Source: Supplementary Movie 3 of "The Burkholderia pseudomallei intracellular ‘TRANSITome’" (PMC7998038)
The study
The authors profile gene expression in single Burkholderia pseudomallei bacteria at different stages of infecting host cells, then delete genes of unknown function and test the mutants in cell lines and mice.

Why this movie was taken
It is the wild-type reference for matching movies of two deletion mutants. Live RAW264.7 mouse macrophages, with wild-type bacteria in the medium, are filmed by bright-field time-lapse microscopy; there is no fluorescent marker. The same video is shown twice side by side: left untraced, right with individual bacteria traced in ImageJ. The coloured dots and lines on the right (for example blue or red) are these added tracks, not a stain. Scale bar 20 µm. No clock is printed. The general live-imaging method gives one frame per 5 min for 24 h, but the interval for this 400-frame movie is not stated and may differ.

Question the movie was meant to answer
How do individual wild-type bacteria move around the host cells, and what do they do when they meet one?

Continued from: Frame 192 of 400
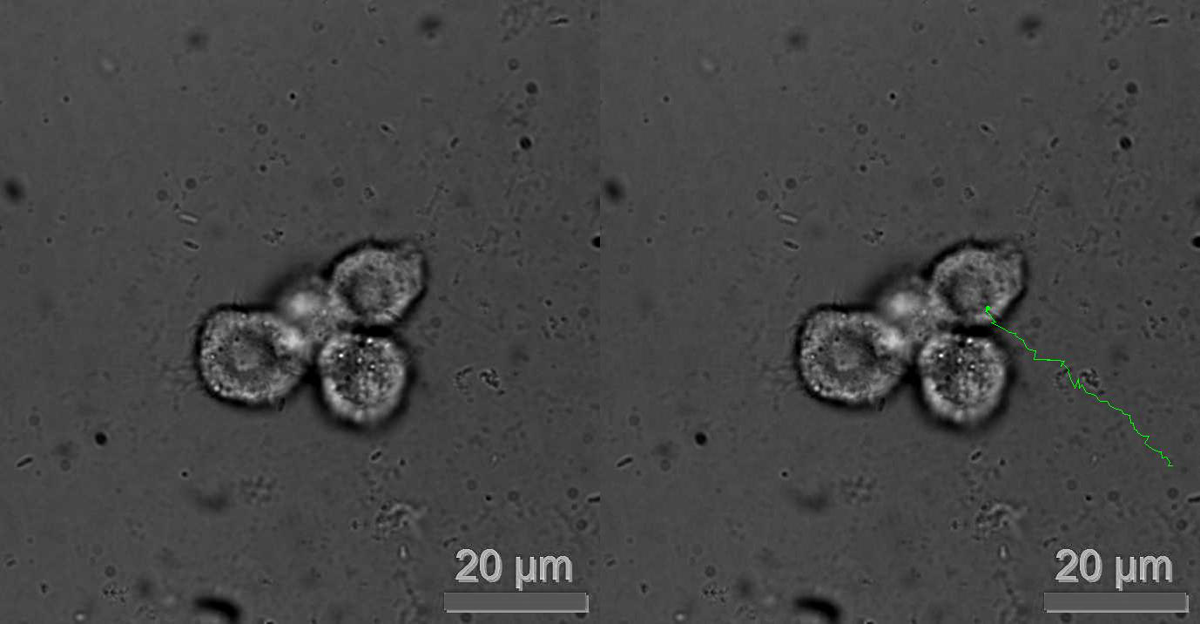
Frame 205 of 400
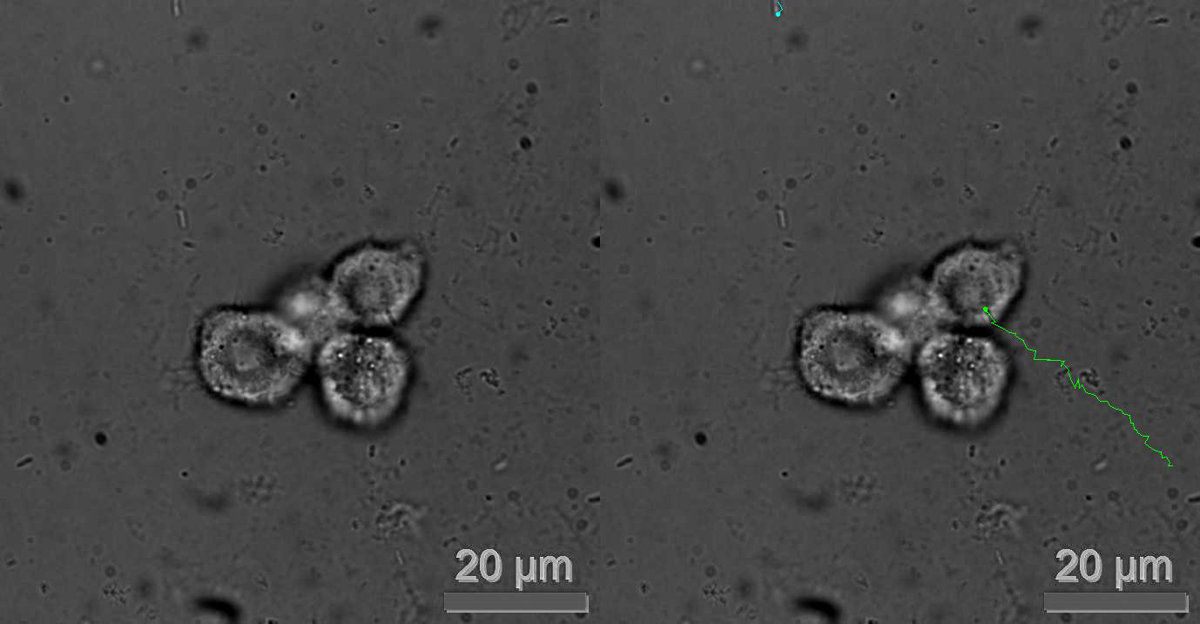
The second tracked bacterium is still held at the upper macrophage. Its marker moves only a fraction of a micrometre over these 13 frames, about 36 frames since contact, while the dark rod keeps changing tilt across the lower margin. Swimming has not freed it, which makes adhesion near one pole or trapping between the cells more likely than a passing collision. Uptake is still not shown, because no cup forms and a rod over the cell could be on it, under it or inside.

A third bacterium is tracked into view about 40 µm above the cluster by frame 203. Its path is only about 2 µm long, too short to show swimming or attraction to the cells.

The rod at the leftmost macrophage's lower edge is dot-like at frames 198–201, then lies flat and faint against the margin by frames 203–204 and is nearly end-on again at 205. It is still swinging on its contact rather than being taken up. Above that cell, free rods swing through large angles around almost fixed centres, which fits Brownian rotation or loose attachment to the glass. The macrophages hardly change.

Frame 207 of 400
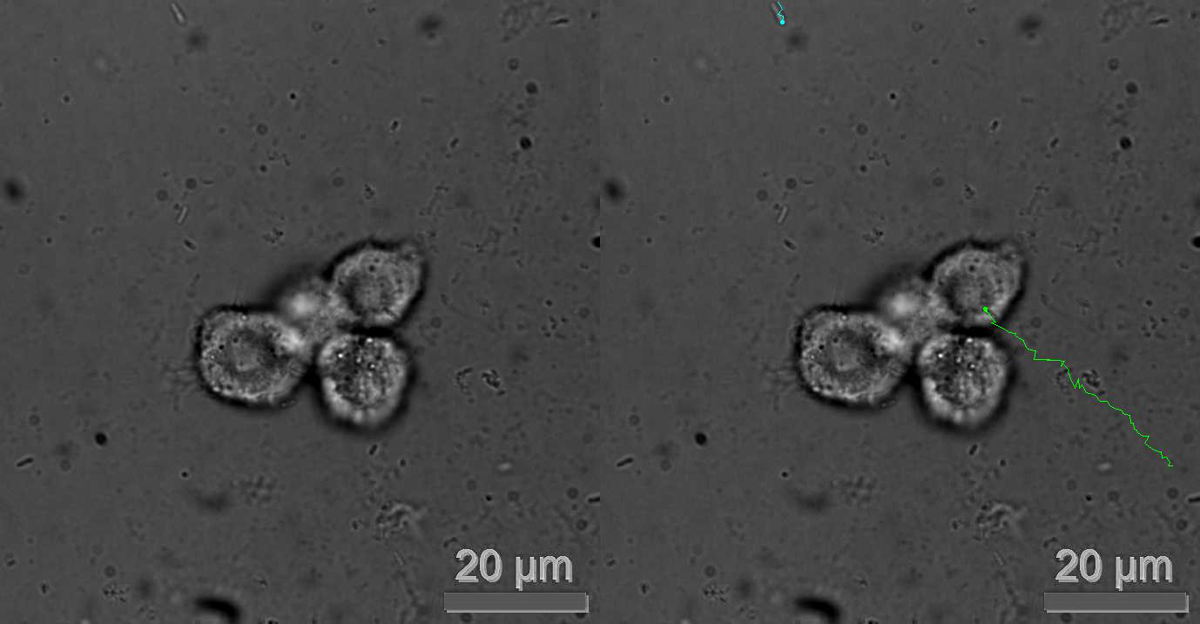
The third tracked bacterium is now advancing into the area above the cluster. It moves about 1.3 µm toward the macrophages in two frames, roughly along its own long axis, as a rod pushed by its flagella would. Thermal drift could still produce so short a path, now about 3 µm in all, and at about 40 µm from the cells the heading cannot show attraction to them.

The free rod above the leftmost macrophage swings its tilt and shifts by less than 1 µm, mostly away from the cells. That opposite drift argues weakly against a shared flow carrying the newcomer.

The second tracked bacterium stays arrested at the upper macrophage, about 38 frames after contact, still without a visible cup. At the leftmost cell's lower edge, the attached rod turns from end-on to lying along the margin, so it keeps its hold while its free end swings.

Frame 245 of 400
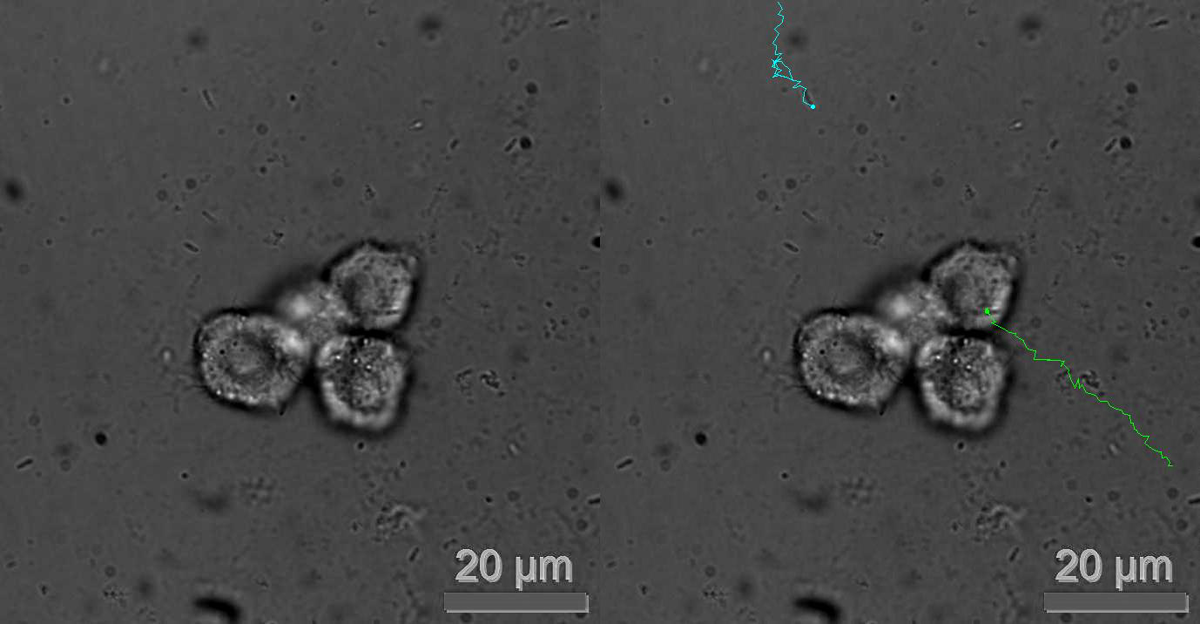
The third tracked bacterium approaches the macrophages in two runs separated by a pause, as a flagellated swimmer that stalls and reorients would. It covers about 8 µm by frame 220, zigzags and slips back until about frame 232, then resumes on a new oblique heading at a similar pace, roughly 0.6 µm per frame. Of two free rods above the leftmost cell, one drifts about 4 µm sideways and the other only swings in place, so flow hardly explains its headway. It is still about 25 µm from the cells, and the stall argues against simple homing.

The second tracked bacterium has stayed at the upper macrophage for about 76 frames. Its dark rod swings from crossing the lower margin to lying along it by frame 245, so its attachment or confinement still lets it turn, but whether it lies on or inside the cell remains unclear.

At the leftmost macrophage's lower edge, the attached rod points outward again, supporting a retained, pivoting bacterium over uptake. The upper macrophage slowly pulls in its outer corner and the lower one becomes more angular. On the leftmost cell, wavy folds appear by about frames 230–240 on the side facing the lower one. All three changes probably reflect cortical actin remodelling, and none forms a cup around a bacterium.

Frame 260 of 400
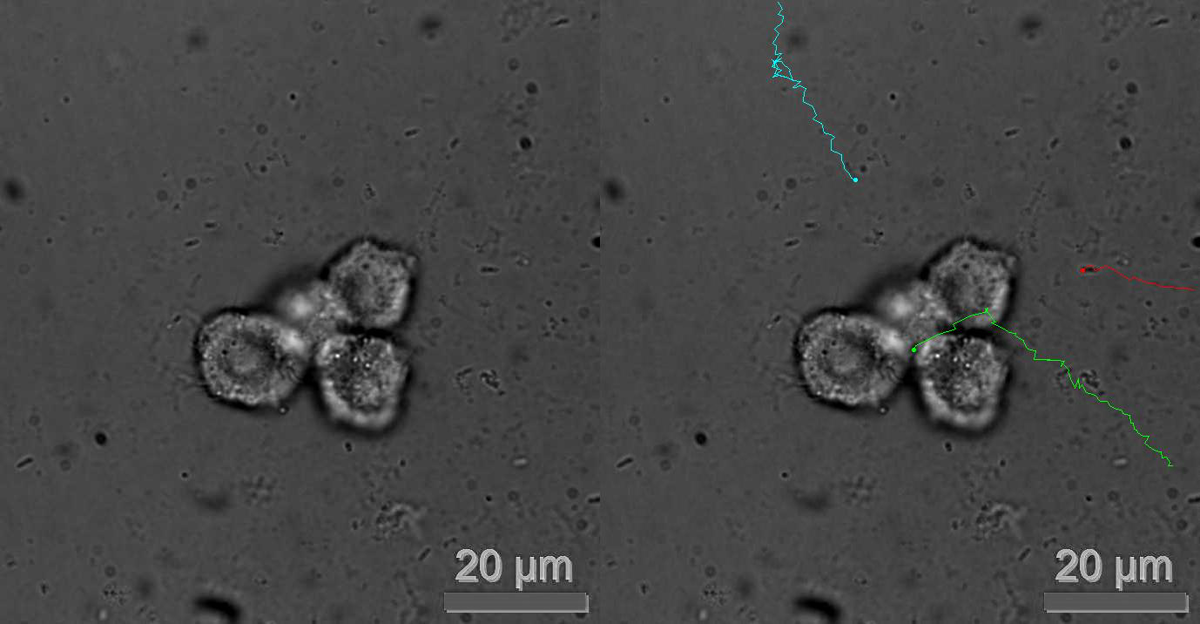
The second tracked bacterium breaks its long hold on the upper macrophage and leaves, which favours reversible adhesion over early uptake. It stays put through frame 253, some 84 frames after contact. Its dark rod then slides out of the lower margin lengthwise at frames 254–256 and enters the cleft between the upper and lower macrophages, reaching the junction near the leftmost cell, about 11 µm away, by 260. At 1–2 µm per frame it outpaces its own approach and matches the first bacterium's departure, so flagellar swimming guided by the cell walls is likely. Actin-tail propulsion inside the host would not readily carry it across a cell boundary.

An untraced rod swims past the outer side of the upper macrophage from frame 254 at about 2 µm per frame and reaches the lower macrophage's outer margin by 259, still moving at 260. The third bacterium continues its run without another stall, at roughly 0.8 µm per frame, to within about 15 µm of the cluster. A fourth swims in toward the upper macrophage, its body aligned with its path, and slows about 9 µm short of the cell. These differing headings argue against one uniform flow. The macrophages extend no visible cup.

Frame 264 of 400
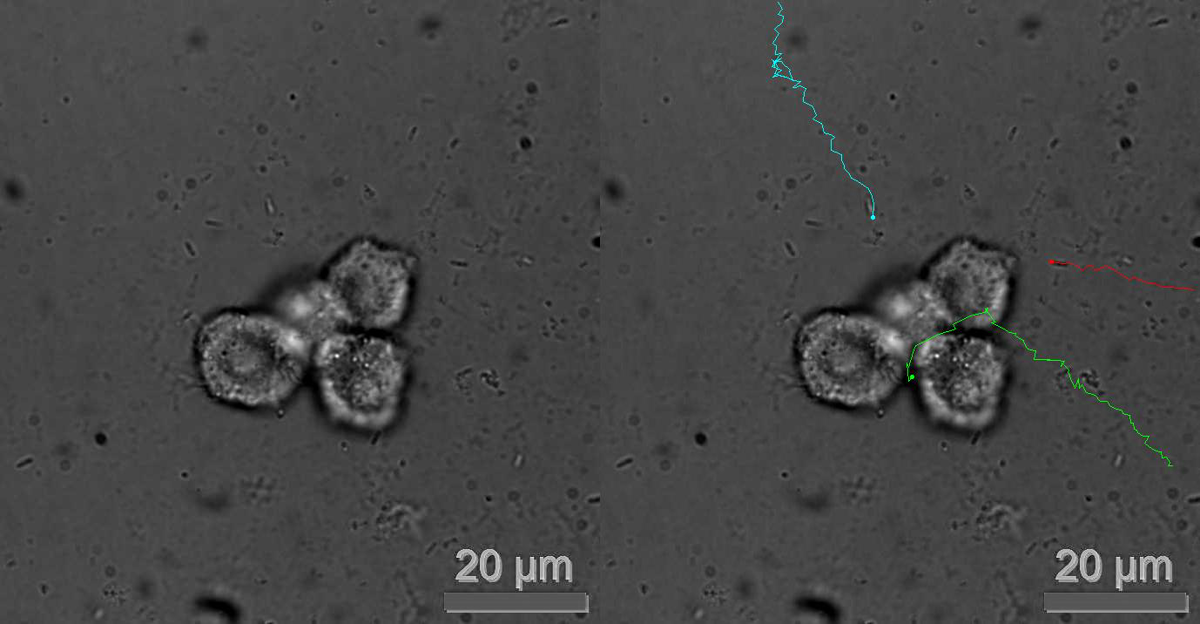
The second tracked bacterium follows the host surfaces around a corner. It turns at the three-cell junction and moves about 4–5 µm down the cleft between the leftmost and lower macrophages by frame 262. It then slips back a little under 1 µm and stalls. Sliding through the gap between cells fits a swimmer steered by their walls, and the stall probably reflects narrowing or renewed adhesion. The rod is hard to make out in the dark cleft, so a position above or below the cells remains possible.

An untraced rod shows that touching a host need not stop a bacterium. It runs along the lower macrophage's outer margin at frames 260–262 and is hidden at 263. At 264 a rod, probably the same one, emerges lengthwise from that cell's lower edge, without having paused.

The third and fourth bacteria keep closing on the cluster. The third speeds up to about 1.5 µm per frame, and its body swings as its path curves toward the cells. The fourth continues at just over 1 µm per frame, lengthwise, to about 5 µm from the upper macrophage. Neither has made contact, and two approaches cannot establish chemotaxis. The macrophages do not visibly respond.

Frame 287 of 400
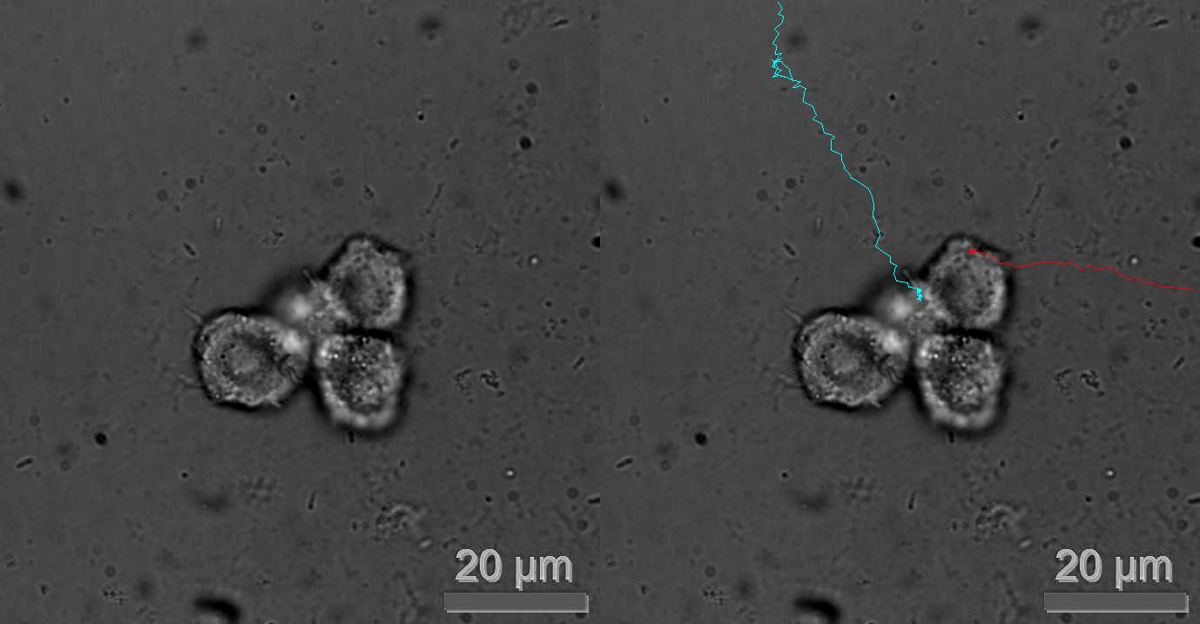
Bacteria are meeting and leaving the macrophages at the same time. The second bacterium clears the cleft between the leftmost and lower macrophages, so its stall there was brief. It heads straight out below the cluster as a clearly visible rod, covering about 14 µm by frame 283 and slowing from roughly 1.1 to 0.6 µm per frame. Its trace ends at 285 with the rod still moving away, and this second release after a long hold strengthens the case for reversible adhesion.

The fourth bacterium reaches the upper macrophage's outer corner by about frame 268. It slides some 6 µm along the upper margin, body parallel to it, slowing until it nearly stops by frame 279. Swimming against a curved surface until adhesion takes hold would give this sequence. The third reaches the out-of-focus macrophage beside the upper cell. From about frame 279 its leading pole only jitters at the contact while most of its body still projects outside.

Neither new arrest shows entry: the third is visibly still outside, and no cup forms around either. The rod at the leftmost cell's lower edge also stays attached, pointing outward or lying flat. Because traced bacteria were selected, these arrivals cannot establish attraction.

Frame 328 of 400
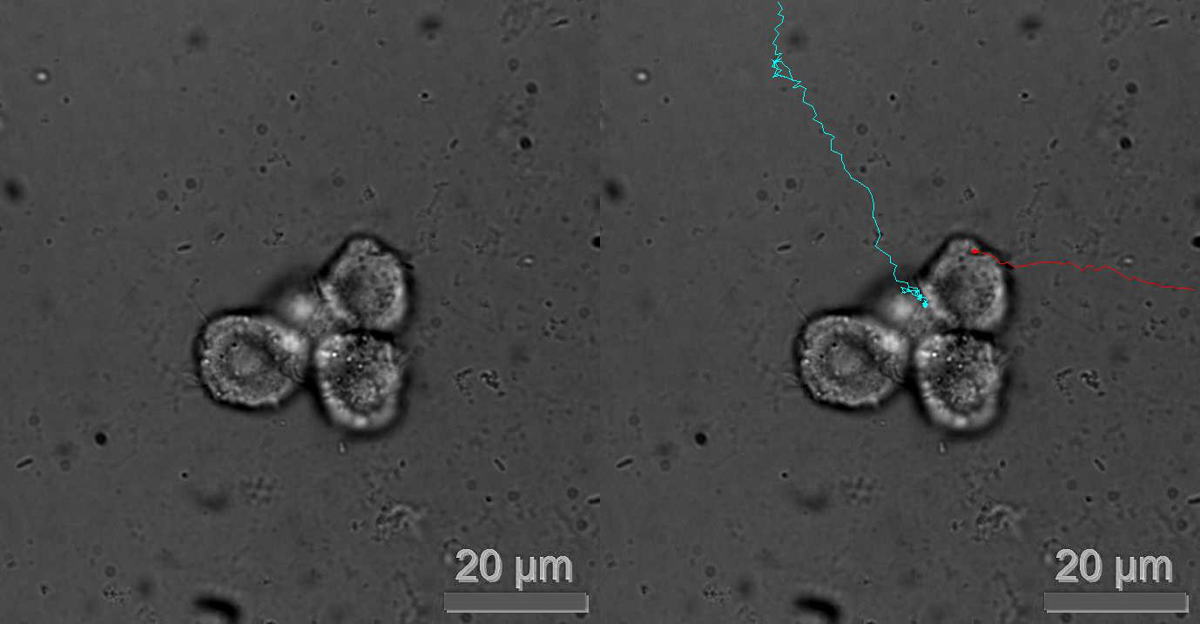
The third bacterium keeps probing the contact between the upper and out-of-focus macrophages instead of staying fixed. Its rod first pivots on its leading pole and backs out by about 2 µm by frames 301–307, still fully outside. It returns by 314, then moves about 1.5 µm farther in by 321 and lies lengthwise against the upper cell's inner margin. This reciprocating path fits a swimmer reversing in a confined space, or weak attachments breaking and reforming; thermal motion is also possible at this range. Because the whole rod stays visible along the margin, it has probably settled in the cleft rather than been taken up.

The fourth bacterium shifts by less than 1 µm at the upper macrophage, about 49 frames after it nearly stopped, and shows as a dark rod flat against the upper margin. Adhesion is likely, but earlier releases show that such a hold need not end in entry, and no cup forms.

The rod attached to the leftmost macrophage's lower edge since about frame 174 loosens at about frames 312–320. It drifts a micrometre or two off the margin, tumbling as it goes, so one-pole attachment is reversible too. That cell's long, thin outer projections persist and are probably filopodia, while the folds facing the lower macrophage remain. The cell bodies otherwise barely change.

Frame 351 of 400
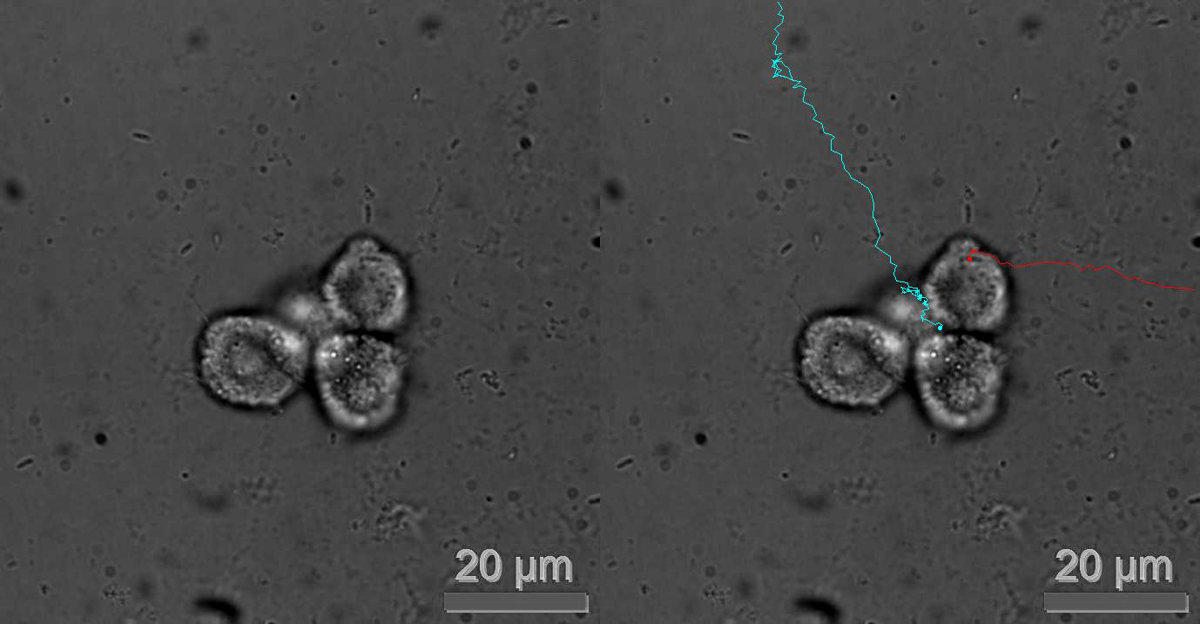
The third bacterium stops shuttling and works its way around the upper macrophage. It holds until about frame 332, then creeps along the cell's inner margin as a dark rod lying lengthwise against it. It takes its largest step, about 2 µm, between frames 343 and 347, leading pole first, and turns into the cleft with the lower macrophage by 349. Its net advance is only about 4 µm, far slower than its approach, as expected for a swimmer hindered by walls or repeated weak adhesion. Alignment with its path favours continued motility over the wedged rod I considered, but carriage by a moving host surface is possible.

The fourth bacterium shifts about 1 µm inward from the upper macrophage's margin by frame 336, then barely moves, a dark rod changing only its tilt. A small adjustment like this fits a tethered rod, and without a cup it does not show engulfment.

An untraced rod slides up the same cell's outer side at frames 324–329, pivots with one end on its shoulder at 336–340, and stays close by until 348. It is off the apex and pointing away by 351, so the touch ends in release. A loose rod also comes back to the leftmost cell's lower edge by about frame 343. The macrophages hardly change shape.

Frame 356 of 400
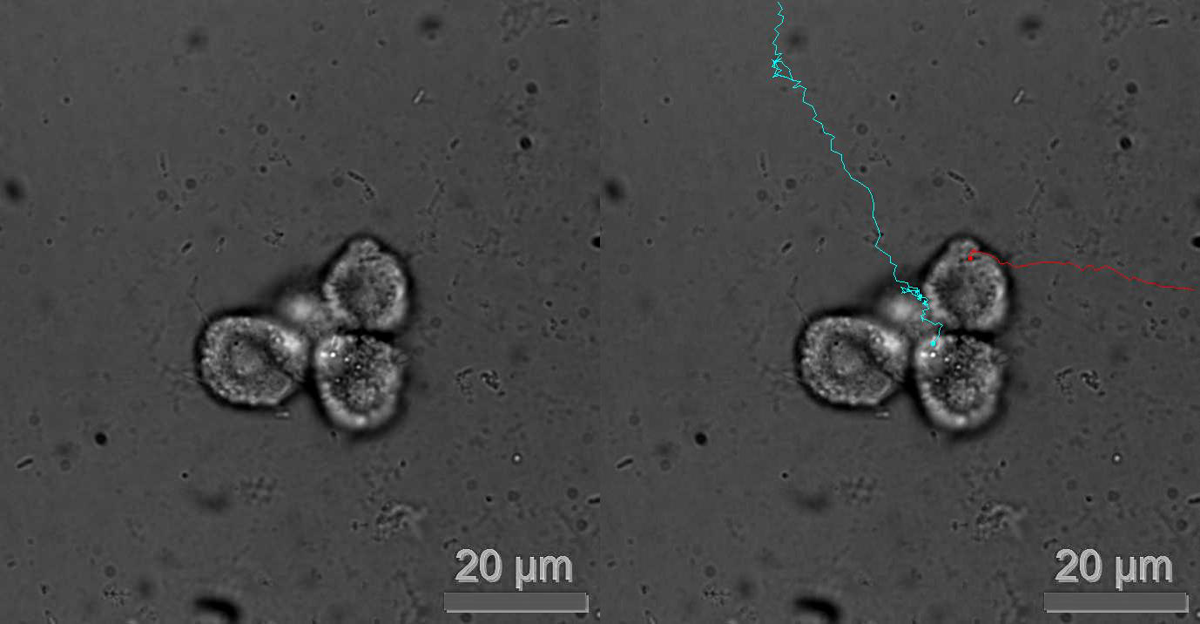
The third bacterium leaves the cleft beside the upper macrophage and crosses onto the shoulder of the lower one that faces the leftmost cell. It moves about 2.4 µm by frame 354, then stalls through 356, repeating its earlier move-and-hold pattern. A rod appears end-first in the cleft at 353 and as a streak just inside the lower cell's outline from 354, matching the marker. Swimming along closely packed cell surfaces, with brief adhesion or steric trapping, would explain this. It could lie above, below or inside the cell there, and no cup forms, so entry remains unproven. Travel between two hosts argues against carriage by one cell's surface, which I had allowed.

The fourth bacterium stays essentially fixed at the upper macrophage, consistent with adhesion. The untraced rod, or pole-to-pole pair, that stood off that cell's apex moves about 6 µm farther away in five frames, changing its tilt on the way. That is about 1 µm per frame, comparable to other departures, so it is probably swimming off after its touch. A rod also becomes clear side-on just below the leftmost cell's lower edge. The macrophages do not visibly respond.

